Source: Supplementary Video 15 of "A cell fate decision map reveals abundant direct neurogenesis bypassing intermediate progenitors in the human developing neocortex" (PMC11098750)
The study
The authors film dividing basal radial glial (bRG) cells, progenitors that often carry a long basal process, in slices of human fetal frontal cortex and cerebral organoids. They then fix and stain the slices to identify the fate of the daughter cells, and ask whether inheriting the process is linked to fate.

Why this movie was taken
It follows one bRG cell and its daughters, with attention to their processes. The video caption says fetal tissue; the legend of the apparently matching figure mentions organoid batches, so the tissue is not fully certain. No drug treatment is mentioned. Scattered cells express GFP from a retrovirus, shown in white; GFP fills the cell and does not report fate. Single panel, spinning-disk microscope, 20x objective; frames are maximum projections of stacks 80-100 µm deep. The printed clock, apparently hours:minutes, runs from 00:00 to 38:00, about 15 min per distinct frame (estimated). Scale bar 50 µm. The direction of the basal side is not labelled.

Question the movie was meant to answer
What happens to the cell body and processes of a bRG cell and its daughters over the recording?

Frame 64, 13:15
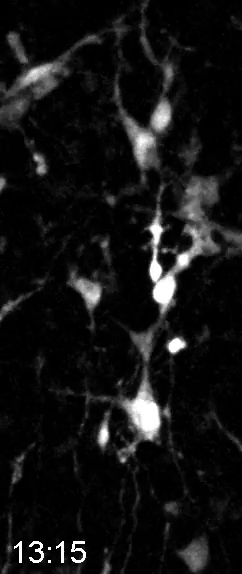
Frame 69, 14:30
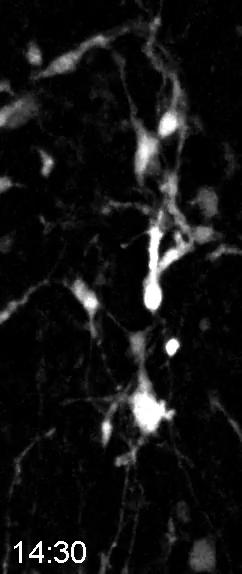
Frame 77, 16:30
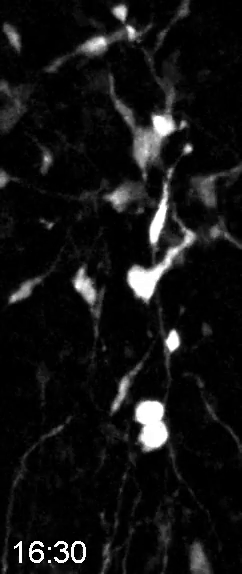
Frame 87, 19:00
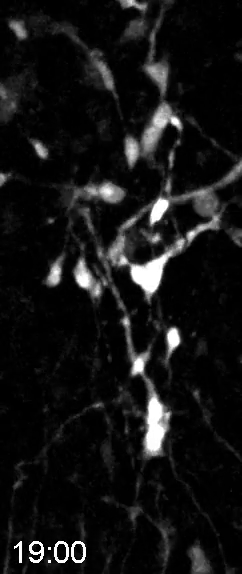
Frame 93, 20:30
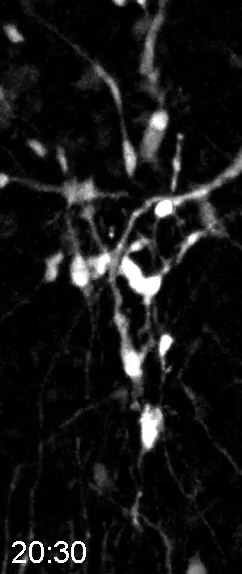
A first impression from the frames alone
Ascending process vanishes at cytokinesis and returns on the same course within about 30 minutes. Seen: the mother has a tapered ascending process at 16:00. No thick process is visible at 16:30. A long process lies on the old course at 17:00, on the upper daughter's side. Known: radial glial fibres can thin almost below detection in mitosis, and some daughters regrow a retracted process fast. Inference: refilling of a retained thread is more likely. If so, scoring inheritance from cytoplasmic GFP at the moment of division would give false negatives.

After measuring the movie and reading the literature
Cell's process vanishes at division, then returns
In one dividing cell in a human brain slice, the upward arm drops out of view when the cell rounds up, and its upper daughter shows an arm on nearly the same course about half an hour later, which resembles known behaviour of dividing radial glia and neuroepithelial cells.

The mechanism cannot be decided here: a membrane label, photo-labelled process or raw unsaturated stack would be needed, and none is available. What follows is one cell.

The observation is real. At 16:00 the lower bright cell has a tapered process pointing up. One frame later it is a smooth sphere and at 16:30 a round pair, with no ascending process. Along the old course the signal falls from 83.5 grey levels to 9.3 and 7.8, which does not stand out from the surroundings, while a thin neighbouring thread keeps 34-53. Focus loss, drift and spliced frames do not explain this. The loss accompanies rounding, slightly before the furrow.

The process returns from the upper daughter: a stub, then a long process at 17:00. Its leading edge moves about 28 µm in 15 min and has a brighter tip. The new course is nearly parallel to the old, about 3 µm to the left. The daughter later moves up it.

The first reader preferred refilling of a retained thread. The course and speed suit this, as does Video 14, where a longer process fades to background and returns to the same junction. That is the only clear repeat in five movies. Videos 9 and 10 look similar by eye, but the measurements do not firmly show the loss. In Video 1 the process stays visible, thinned and beaded, in Video 13 it is still seen, and this movie's own focal cell keeps a thick process just before dividing. So disappearance is not general. This process was also only three to four hours old, short and free-ended, and nothing is seen ahead of the advancing edge. Retraction with regrowth is almost as likely. A thread below about a tenth of the earlier signal would be missed.

The proposed false negatives, if inheritance were scored at the moment of division, are sound in principle but not shown to affect this study. In the one example checked, Fig. 5f, the round daughters carry no process mark and a later panel does. I did not find when inheritance was scored. The cell of this finding is not annotated or identified; Extended Data Fig. 6 follows another cell.

Nor is the behaviour new. PMC5290330 reports radial-glial fibres thinning to near-undetectable and thickening again in one daughter, full retraction with regrowth in tens of minutes in neuroepithelial cells, and that thinning prevented quantification by timelapse. What remains is one additional, unidentified example.

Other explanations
1. Full retraction, then fast regrowth on nearly the same track, about 43%. For: the edge advances from the soma with a brighter tip; 3 µm offset; short process, as in the retracting neuroepithelial type (mean 71 µm against 157 µm for the retaining type), where regrowth begins under 30 min after cytokinesis. Against: roughly 110 µm/h, from one interval, is fast; the old course is closely followed. A refilling front could also look bulbous. In PMC5290330 retraction was progressive over successive frames at 4-6 min intervals; 15-min frames here cannot show that.
2. Focus, drift, gain or spliced frames, about 3%. Against: neighbouring threads keep their signal, shifts are below 1 px, every frame differs.
3. The returning process belongs to another cell projected over this one, about 4%. For: maximum projection of a deep stack, with another cell crossing the path. Against: it joins the upper daughter, which later moves up it between about 20:00 and 22:00.
4. The cell is a multipolar or glial (possibly oligodendrocyte) progenitor, not a bRG. Compatible with any mechanism and untested. For: changeable, branched shape before division. No stain in the figures I viewed identifies it.

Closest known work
PMC5290330 (opened; Nat Commun 2017, human neuroepithelial and radial glial cells). Same: in 12 first-trimester radial-glia-like divisions the GFP-filled basal fibre was retained, thinned in M-phase, sometimes to near-undetectable except for varicosities, then thickened again in one daughter. The same paper reports full retraction and regrowth within tens of minutes in 40 of 40 neuroepithelial cells, rejects 'inflation' there on the basis of growth cones and often-shifted position, and says thinning precluded quantifying retention by timelapse. It therefore contains both readings and the visibility caveat. Differs: ventricular-zone divisions in early tissue and organoids. Left as new: one more, unidentified cell in this movie, with a mechanism that is undecided.
PMC11098750 (the source, opened in passages): process inheritance and regrowth in human bRG; Fig. 5f shows an unremarked example.
PMC7467727, PMC7822038 and PMC4931277 were seen as search abstracts only, not opened.

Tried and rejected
Retained thread at higher gain, log scale and minimal-cost path: none above background. Drift, focus or splicing: rejected. My earlier count of 3 of 5 repeats is withdrawn: the Video 9 and 10 corridors do not show a firm loss. GFP mass balance was not attempted because the soma is saturated. Tip speed beyond frame 80 is not measurable. Searches on oligodendrocyte progenitors at mitosis and on retraction fibres gave no closer precedent among the abstracts shown.

